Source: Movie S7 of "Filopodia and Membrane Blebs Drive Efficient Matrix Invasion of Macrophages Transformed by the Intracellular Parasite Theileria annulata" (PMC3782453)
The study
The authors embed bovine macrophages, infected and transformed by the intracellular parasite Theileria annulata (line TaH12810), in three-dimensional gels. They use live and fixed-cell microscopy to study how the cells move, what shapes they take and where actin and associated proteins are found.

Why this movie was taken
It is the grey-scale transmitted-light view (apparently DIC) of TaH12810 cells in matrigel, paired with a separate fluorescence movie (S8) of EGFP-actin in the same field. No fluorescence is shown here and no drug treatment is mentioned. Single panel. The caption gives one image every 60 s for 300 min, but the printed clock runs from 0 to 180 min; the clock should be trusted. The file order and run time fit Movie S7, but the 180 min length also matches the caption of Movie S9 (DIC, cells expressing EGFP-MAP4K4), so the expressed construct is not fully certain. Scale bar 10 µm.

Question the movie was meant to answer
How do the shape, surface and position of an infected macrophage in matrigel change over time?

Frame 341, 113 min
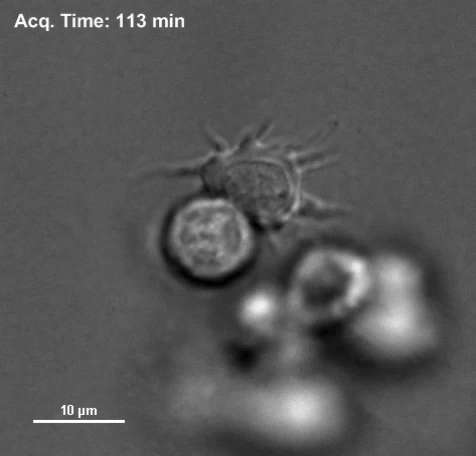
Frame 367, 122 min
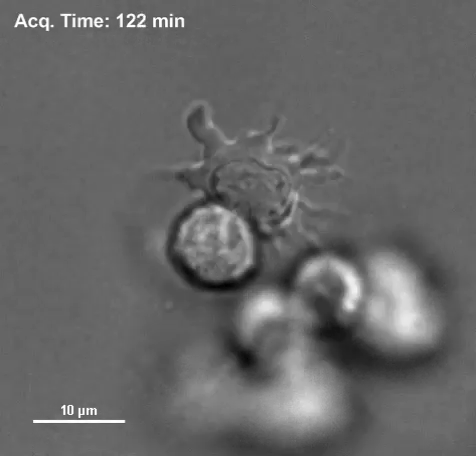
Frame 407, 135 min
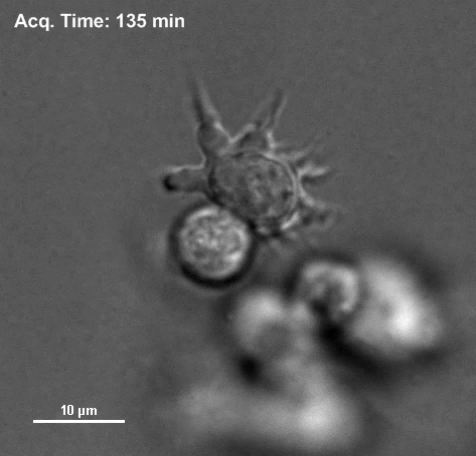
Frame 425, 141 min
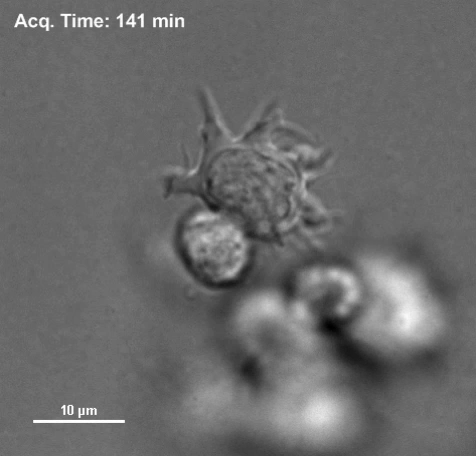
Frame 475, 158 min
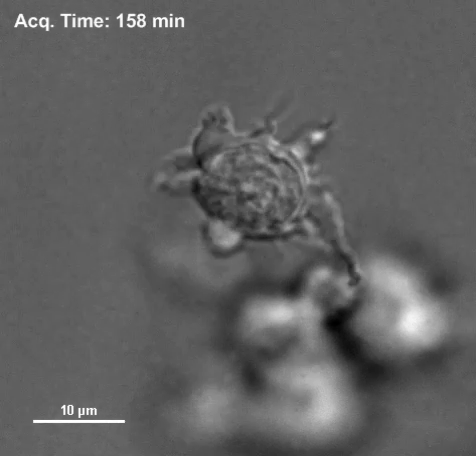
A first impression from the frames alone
The old body empties slowly, then collapses after it becomes smaller than the core. The body's width falls slowly for a long time, roughly 10.5 µm at 72 min, 9-9.5 µm at 108-118 min and 8 µm at 138 min. It then falls from about 7 µm at 149 min to 4 µm at 158 min and is gone by 163-164 min. If spherical, its volume loss per minute is several times greater around 149-158 min than before. Body and granular core reach similar widths at about 120-130 min, before the acceleration. Inference: under equal cortical tension, the smaller of two joined spheres has the higher Laplace pressure and empties into the larger. The early transfer would then need active bias, while the end could be partly a tension-driven instability. Passage of a large organelle that had plugged the neck, or a late rise in myosin activity, could also produce it. The widths are rough readings from single optical sections.

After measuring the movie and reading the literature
Infected macrophage empties its rear in two speeds
In two filmed parasite-infected macrophages squeezing through a gel, the rear half emptied slowly and then faster, but what causes the change is untested, and the idea that the smaller half collapses because it is smaller is not supported.

What cannot be tested here comes first: no nucleus, myosin or 3D volume was imaged, so the cause of the speed-up is inference, from two cells.

A Theileria-infected macrophage in matrigel pushes an actin-rich lobe through a neck and drains its round rear body into it. The first reader saw slow shrinkage, then collapse once the body was smaller than the lobe, and suggested Laplace pressure.

I outlined the body in DIC and the lobe in the paired actin movie. Loss does speed up, but earlier and less sharply than stated: 3.2 µm3/min, then about 7.7 after a break at 124 min (95% 120-128), a 2.4-fold rise. A short pause at 110-120 min sharpens that break. A main break at 149 min fits far worse. The late fall in width is partly geometry, since steady loss shrinks a small sphere's diameter ever faster; a further late rise (10.9±1.5) is weakly supported. Body plus lobe volume drifts up 20-25%, so all volumes are rough.

Sizes cross at about 106 min (88-118 by method). For nearly an hour before, contents flow from larger to smaller sphere, against equal-tension Laplace flow, which alone fails (rms 121 versus 17). With an added bias it fits, but no better than two straight lines.

A second cell, S11, also accelerates (2 of 2 measured). Its fastest step, 226-231 min, contains its size crossover, so 5-min sampling cannot order the two. Afterwards loss slows, and the remnant lingers at about 4 to 3 µm from 246 to 266 min. An instability predicts strongest drive then, although a strand at the remnant may tether it. Collapse without a stall is therefore 1 of 2.

Simpler causes are open, each with evidence against it. The inferred junction widens from 3.6 to 5.5 µm around the break, enough for the rise. But it also widened earlier with little gain in flow, and narrowed after 150 min while flow stayed high. A granular core fills the lobe by about 113 min, consistent with organelle passage, though 11 min or more before the break. Rear contraction could drive the end; body-edge actin does not rise, but myosin was not imaged.

The paper prints this cell, says the nucleus limits passage, and models rear contraction through the neck, without an emptying curve in what I read. A related simulation omits kinetics. What is new is a rough two-speed measurement in two cells. The size-crossover mechanism is not supported, though a minor contribution is not excluded.

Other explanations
A. Laplace instability after size crossover, about 15% as a main cause. For: the break follows crossover in the main cell; in S11 the fastest 5-min step contains the crossover (10.3 vs 7.9 µm at 226 min, 8.8 vs 9.0 at 231), and bias + b(1/Rb-1/Rl) fits the main cell (rms 17.6 µm3). Against: Laplace alone fails (rms 121); bias+Laplace is no better than two slopes or a lobe-radius power (BIC 651.1, 650.5, 651.3). In S11 loss slows after crossover and the remnant stays about 4 to 3 µm for 20 min, when 1/R drive should be largest. Caution: S11 sampling cannot order acceleration and crossover, its focus shifts, and a strand seen at the remnant could tether it. A contribution on top of active bias is not excluded.
B. Late rear contraction (myosin/ROCK), about 20%. For: the paper's model; ezrin/ERM at the tail after nuclear passage; with H-1152 the nucleus fails to cross. Flow staying high while the neck chord narrows after 150 min also suits it. Against: body-edge EGFP-actin relative to lobe does not rise: 0.20-0.27 to 128 min, 0.19 at 128-150, 0.13 then 0.10. But the body is dim and out of focus, and actin is not myosin.
C. Focus or hidden-body artefact as the whole effect, about 5%. Edge sharp to about 150 min and the lobe grows in step; but total volume is not conserved and below about 5 µm the outline is unreliable.
D. None or a mixture: the remaining 15%.

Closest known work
Nearest, opened: PMC3782453 - same cell and process, nuclear limit and rear contraction stated. Left as new: only the emptying rates and the break, in two cells.
PMC7480866 (opened in passages): simulated rear squeezing with nucleus and forward pressure gradient; states it did not examine migration kinetics.
PMC6863396 (abstract only): fast 3D rear retraction by membrane-tension/caveolae/RhoA-ROCK feedback; other cells.
PMC3254656 (abstract only): in C. elegans the larger AB blastomere has the higher pressure through higher cortical tension, a caution against equal tension.
PMC6391022 (abstract only): bleb inflation redistributes cytoplasm at constant volume; blebs, not whole-body transfer.

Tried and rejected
Otsu segmentation of the S8 lobe merged with haze; replaced by a star-shaped outline. Rejected for the main cell: constant loss (rms 34.7), loss proportional to body area (49.2), Laplace alone (121); a main break at 149 min. Neck-width cube law as a full account: fails before 104 min and after 150 min. First model script had a syntax error, rerun as 22. S4 and S6 seen only as script montages, not measurable. S14 movie not opened. One size-instability search returned only droplet and pore physics.

